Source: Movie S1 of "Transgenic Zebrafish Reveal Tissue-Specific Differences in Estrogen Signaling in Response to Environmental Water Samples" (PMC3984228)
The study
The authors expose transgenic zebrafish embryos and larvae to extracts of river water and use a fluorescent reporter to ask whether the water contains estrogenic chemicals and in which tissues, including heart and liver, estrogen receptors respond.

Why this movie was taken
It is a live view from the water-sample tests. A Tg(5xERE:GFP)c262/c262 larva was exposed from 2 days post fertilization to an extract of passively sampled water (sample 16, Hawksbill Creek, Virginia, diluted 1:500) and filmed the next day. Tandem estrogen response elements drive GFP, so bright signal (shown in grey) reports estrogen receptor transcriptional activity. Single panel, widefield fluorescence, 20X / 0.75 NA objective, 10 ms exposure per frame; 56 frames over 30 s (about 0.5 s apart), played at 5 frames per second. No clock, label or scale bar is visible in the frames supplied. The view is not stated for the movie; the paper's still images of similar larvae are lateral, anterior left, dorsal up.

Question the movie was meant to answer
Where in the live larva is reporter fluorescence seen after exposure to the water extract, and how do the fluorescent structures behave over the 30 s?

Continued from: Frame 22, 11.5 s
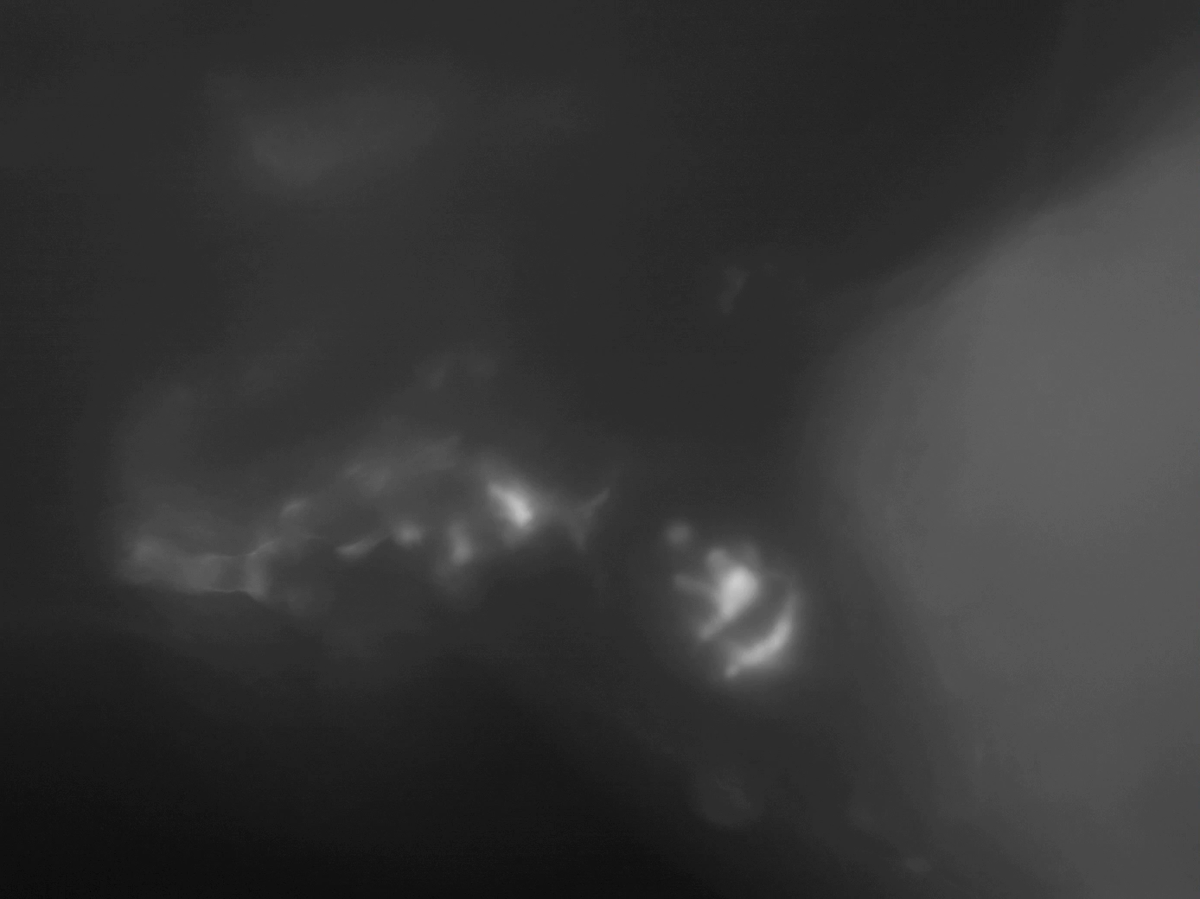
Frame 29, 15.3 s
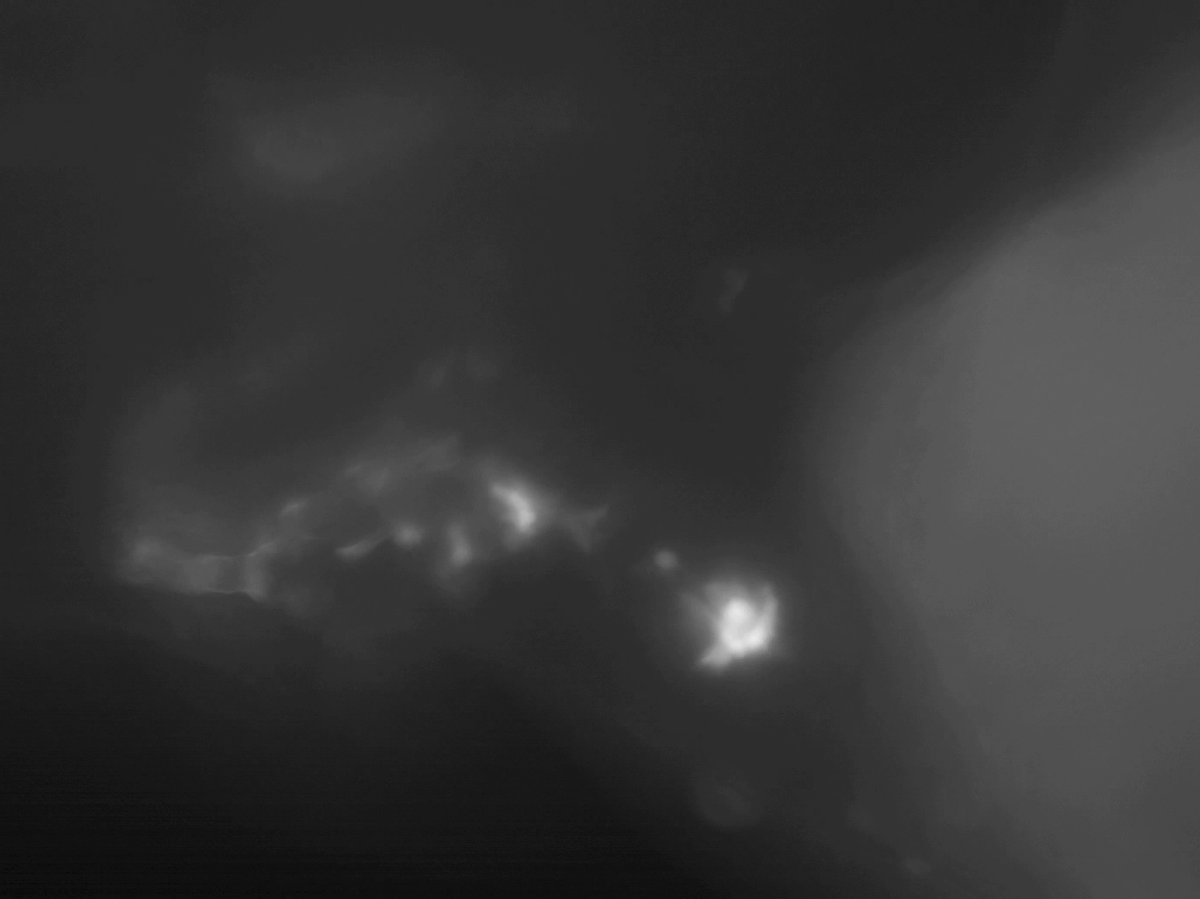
The heart has kept its rhythm through another full cycle, and its estrogen-responsive valve cells are now probably near the end of ventricular contraction. The shut valve was nearer the yolk at 14.7 s and now sits drawn toward the outflow, matching 9.8 and 12.5 s at the same 2.7 s spacing.

The round wall spot and the valve shift headward together, keeping nearly the same distance between them, while the spot comes closer to the presumed outflow cell. The heart therefore seems to carry the shut valve as a unit, with shortening mainly between spot and outlet, as a contracting ventricle would produce. Skipped beats and a projected view keep this inferred.

The yolk-side cells already form a curved rim against the bright core. If this pose precedes reopening, inflow alone probably does not bend them into the arc, as I suggested earlier; the canal wall's own shape may contribute.

GFP shows no net gain, and the forward head cells stay still.

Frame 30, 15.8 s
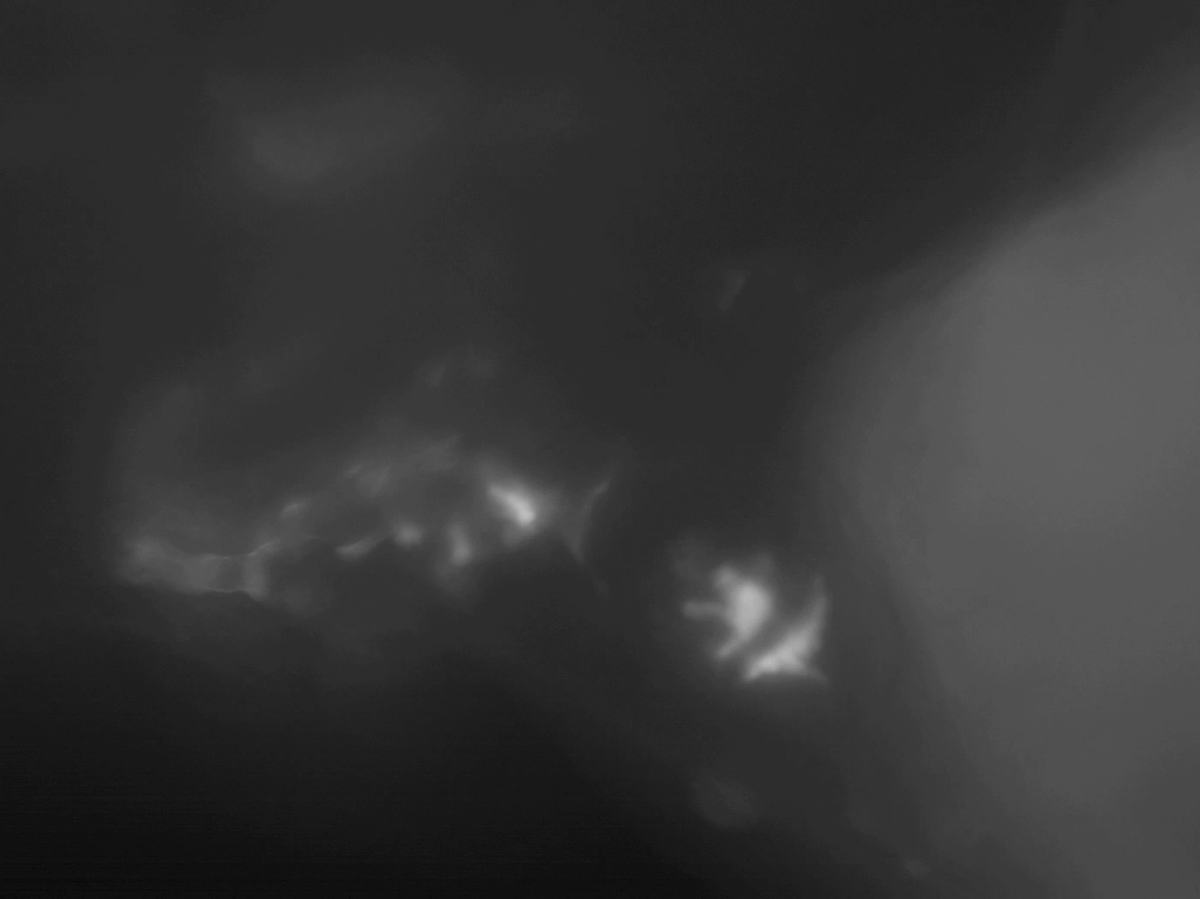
The ventricle is now probably near the end of filling, with its inlet valve still open. The two estrogen-responsive groups are apart, the yolk-side one a broad triangle across a narrow gap, as at 10.4 s. This pose is back after 5.4 s, two of the 2.7 s cycles, so the rhythm holds. The outflow-side cells end up close to where the shut cluster lay, and the yolk-side group accounts for most of the separation.

At the outlet, the presumed outflow cell is straight and the faint fan has spread into a thin arc, its hollow side facing the valve. That curve could be the outlet end of a rounded, filled ventricle stretching weakly GFP-positive cells at the junction. The round wall spot has dissolved into haze slightly closer to the yolk, as expected if the wall swings out of focus when the chamber expands.

The outflow-side cells show headward projections here as well as at 11.5 s, so they are probably a lasting feature of the leaflet or its neighbours, not a passing distortion.

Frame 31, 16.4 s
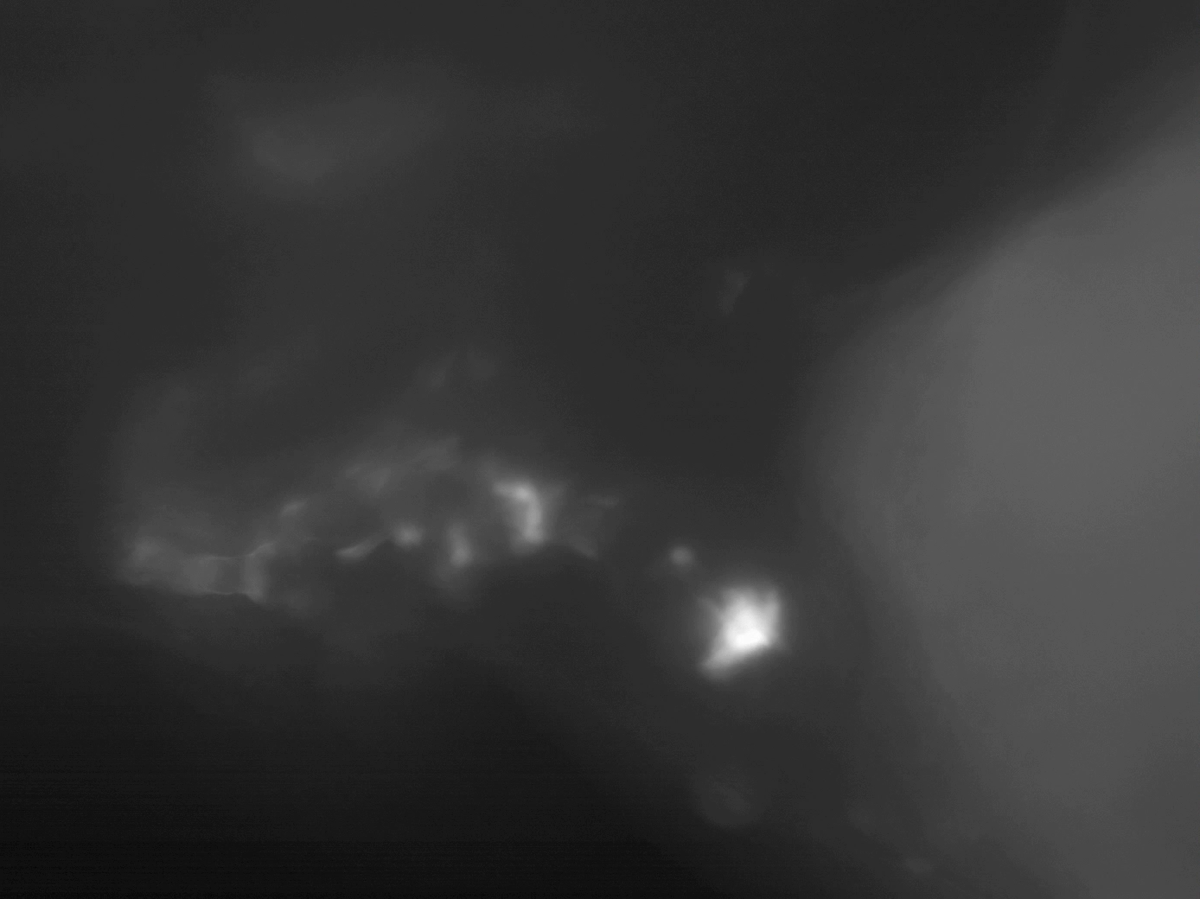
The valve has shut again, and the ventricle is probably in mid-contraction. The two estrogen-responsive groups have merged into the compact cluster seen at 5.5, 8.2 and 10.9 s. This return at 16.4 s, two 2.7 s cycles after 10.9 s, shows the rhythm still holding. The yolk-side group again accounts for most of the closing, and the brighter peak fits overlapping cells with no new GFP.

The headward projections, which I called lasting, no longer stand out separately: one thin spike and a ventral tail remain. They were still visible on the loosely shut valve at 9.3 and 14.7 s, so they probably fold against the leaflet, swing out of focus or are hidden by glare only when the cluster is most compact.

At the outlet, the presumed outflow cell bends into a hook while its front end barely moves, and the fan loses its arc. This suggests a front end anchored near the still head tissue and a rear end moved by the ventricle. The round wall spot is sharp again.

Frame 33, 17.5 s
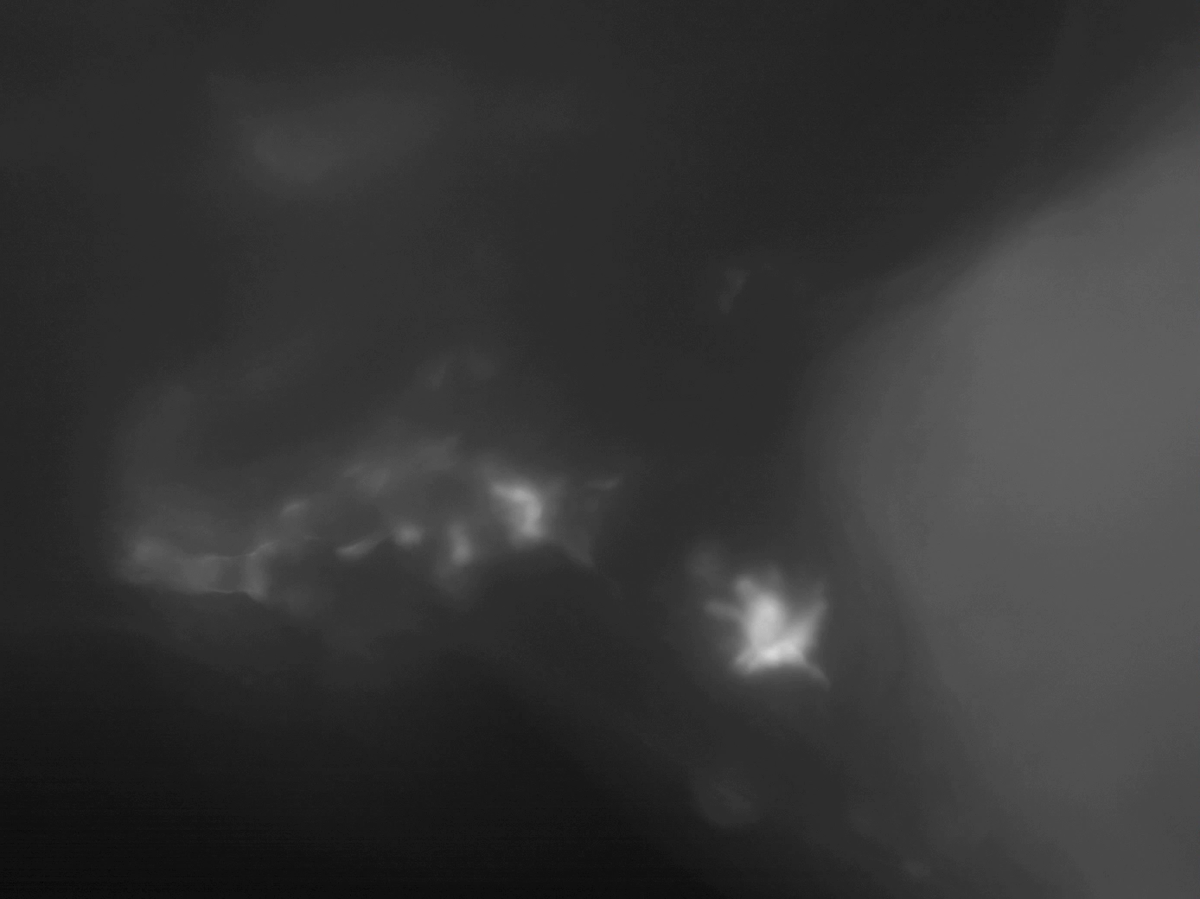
The valve has shut again, probably at the start of ventricular contraction. The estrogen-responsive groups were parted near the outflow at 16.9 s; now they touch nearer the yolk, in the pose the 2.7 s rhythm predicts, though caught slightly earlier in closure than at 14.7 s. They meet along their ventral side but leave a notch dorsally, so closure may spread from one edge, though tilt could look the same.

The ventricle still looks nearly full: the round wall spot is a haze far from the outflow cell, and the faint outlet fan remains broad. The presumed outflow cell is already partly hooked, so its bending may begin before the chamber has shortened much. This places the pose beside late filling, although reversed order would also do so.

The headward projections stand out again on this loosely shut valve, as at 9.3 and 14.7 s; they are probably lasting extensions or neighbouring cells, hidden when the cluster is most compact. A thin process also points yolkward, perhaps along the canal wall.

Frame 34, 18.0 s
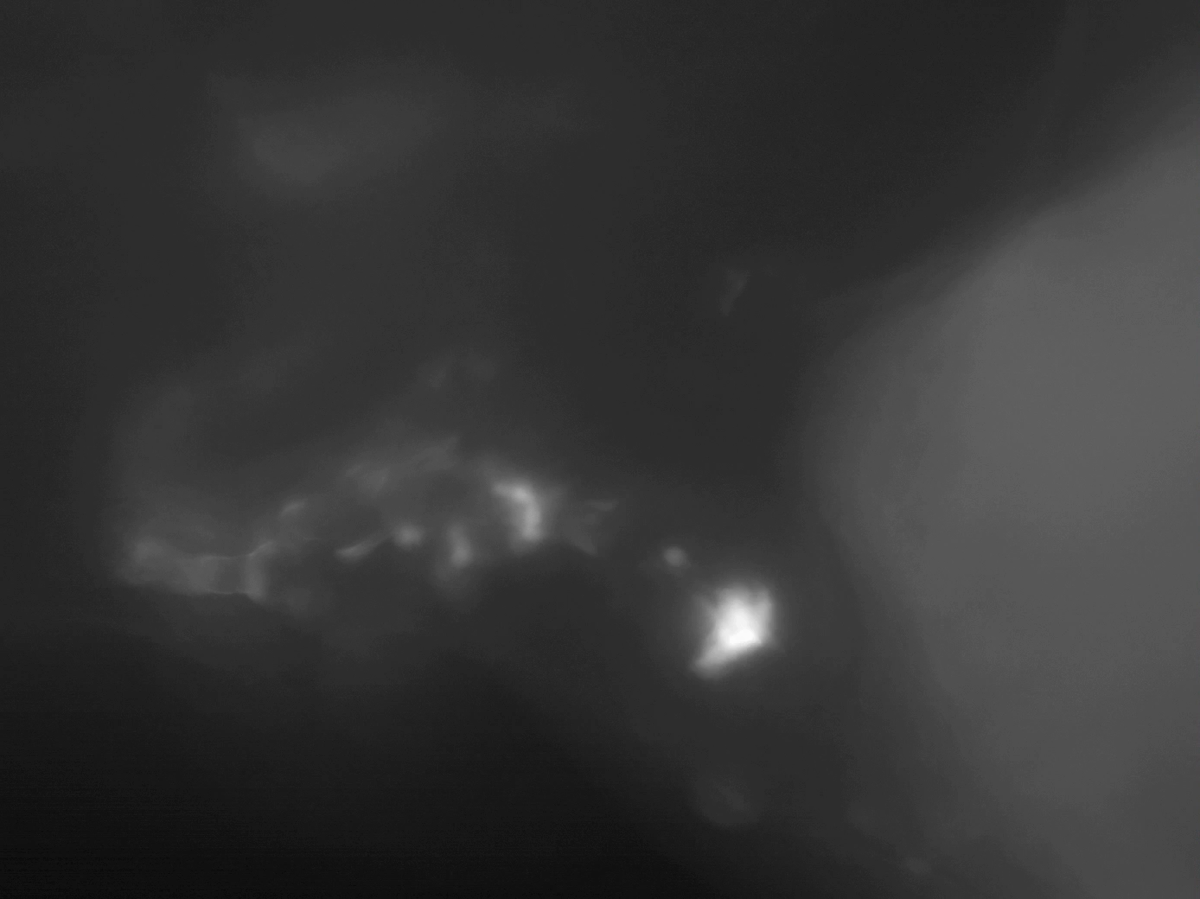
The ventricle is probably between mid and late contraction, with its inlet valve pressed shut. The dorsal notch between the two estrogen-responsive groups has filled in, leaving one dense cluster with a single ventral tail, and the brighter peak fits stacked cells with no new GFP. This supports reading the notch at 17.5 s as incomplete closure, though tilt remains possible. The pose matches 10.9 s better than 15.3 s, the one the 2.7 s rhythm predicted. In my proposed order, the sample now falls about a tenth of a beat early, as if the heart were running slightly behind its former pace.

The valve and round wall spot have both moved headward while keeping almost the same spacing, so the earlier haze was probably the same cell out of focus. The presumed outflow cell stays anchored, and the spot lies roughly one-seventh closer to it, as expected if the ventricular wall has shortened between them. That cell is more strongly hooked than at 17.5 s, and its fan is narrower, which fits ejection still under way.

The headward projections and yolkward process are hidden or folded again. About 1.4 beats probably separate these samples, so this compares two phases and does not follow one contraction.

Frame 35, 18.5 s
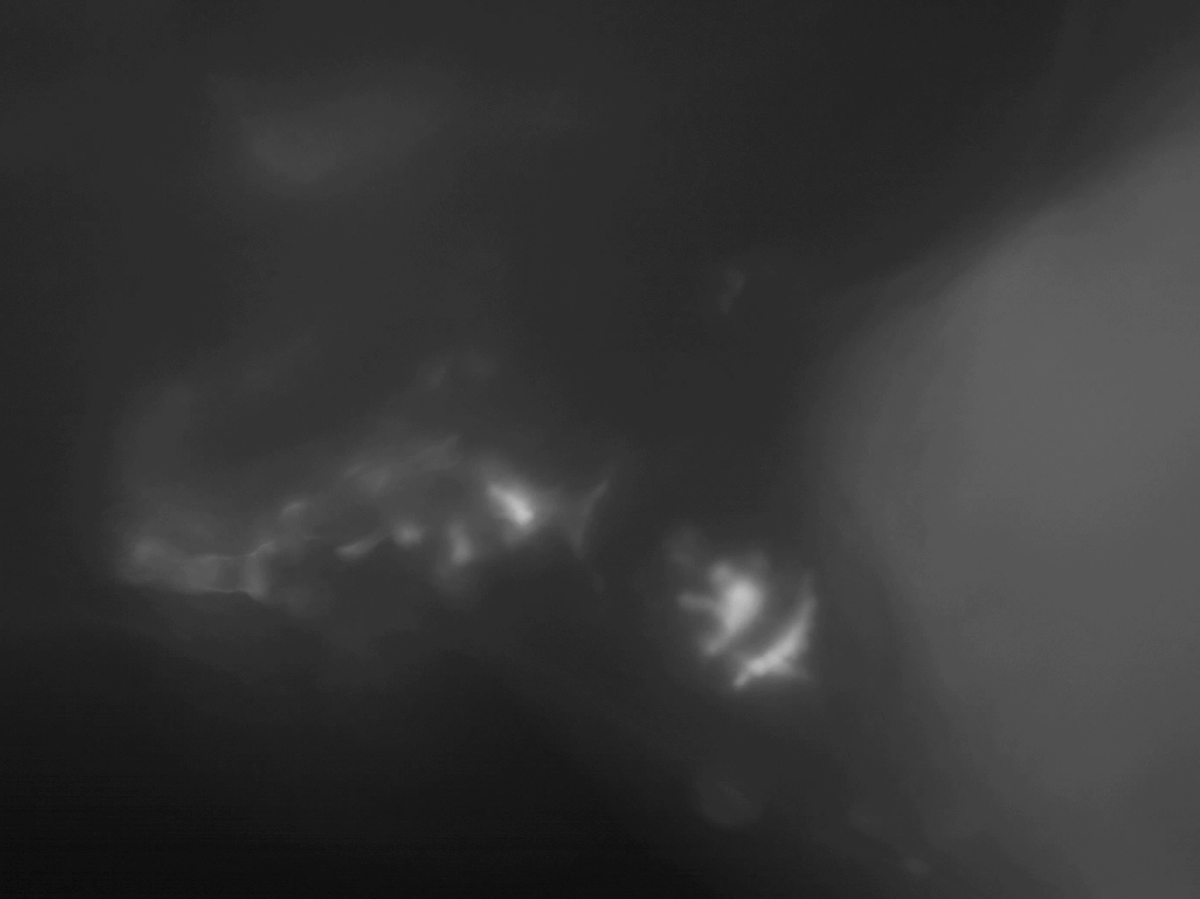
The ventricle is probably filling again through an open inlet. The two estrogen-responsive groups are separated by a continuous gap, and the outlet resembles 15.8 s, so the 2.7 s rhythm still roughly holds. The outflow-side cells stay close to where the shut cluster lay, while the yolk-side cells account for most of the parting.

The yolk-side group is less a broad triangle than a thin, bowed arc with a short spur. The sample may therefore fall a little earlier in filling, the same small lag as at 18.0 s; tilt could also contribute. The gap widens dorsally, which fits the dorsal notch at 17.5 s being the last part to close.

The presumed outflow cell has straightened around its anchored front end, and the fan again forms an arc hollow toward the valve, consistent with a rounded, filling chamber. The wall spot is haze once more. Headward projections reappear, supporting lasting structures, and the dimmer peak reflects cells spreading apart, not lost GFP.

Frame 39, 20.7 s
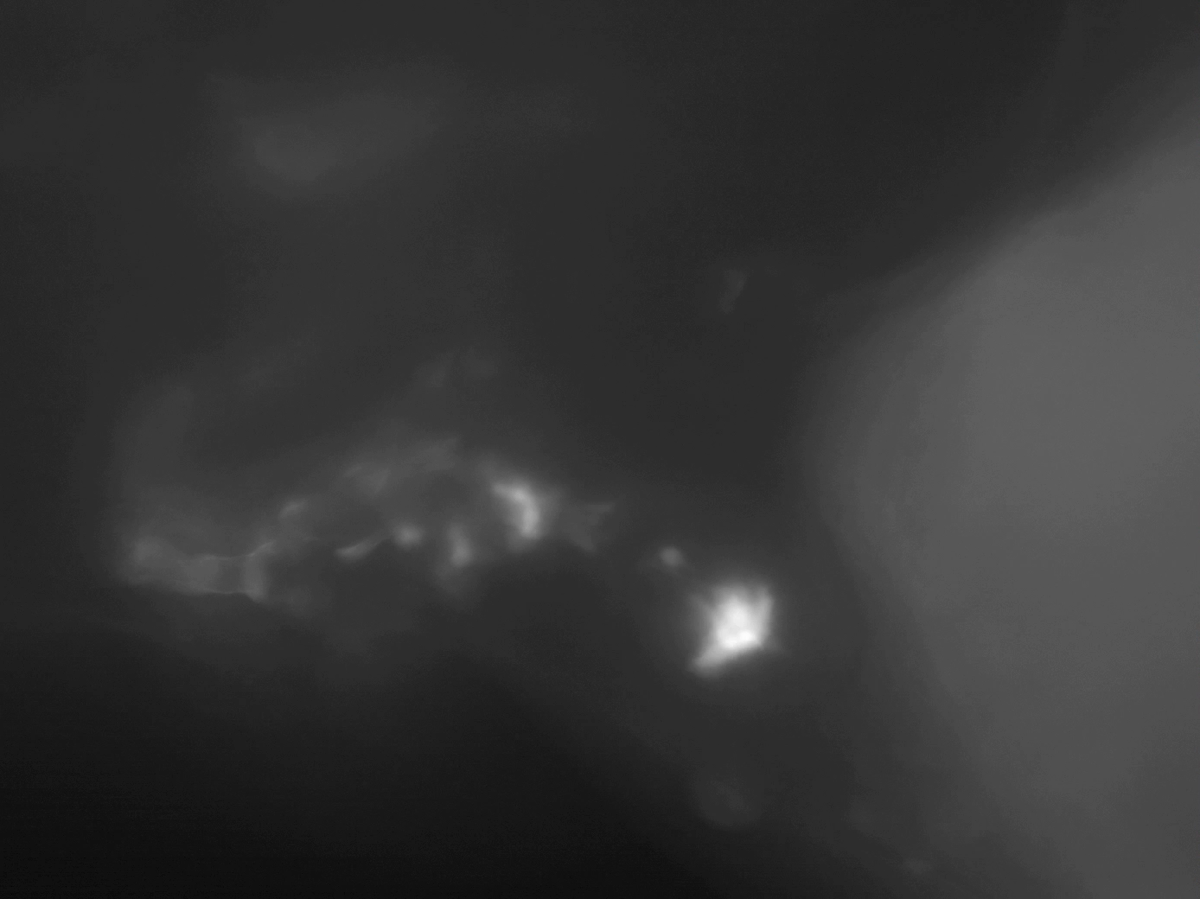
The heart is still pumping, and its estrogen-responsive valve cells are shut again, probably between mid and late contraction. They form one compact cluster, the presumed outflow cell is hooked, and the round wall spot is sharp.

The exact five-pose repeat has slipped. At 19.6 s the valve is still shut and drawn toward the outflow, where the 2.7 s rhythm predicted parted groups. At 20.2 s the groups touch ventrally around a dorsal wedge, and the current pose matches 18.0 s, less advanced than 15.3 s. In my proposed order, each sample now falls about a tenth of a beat earlier than in the first 16 s. Gained over roughly ten beats, that lag means the heart may have slowed by about 1%. Uneven frame timing could look the same; reversed order would imply slight quickening.

The lag supports which poses neighbour each other, though not their direction. The wedge at 20.2 s, with a hazy wall spot and weakly bent outflow cell, strengthens the idea that closure begins ventrally. The forward head cells stay still.

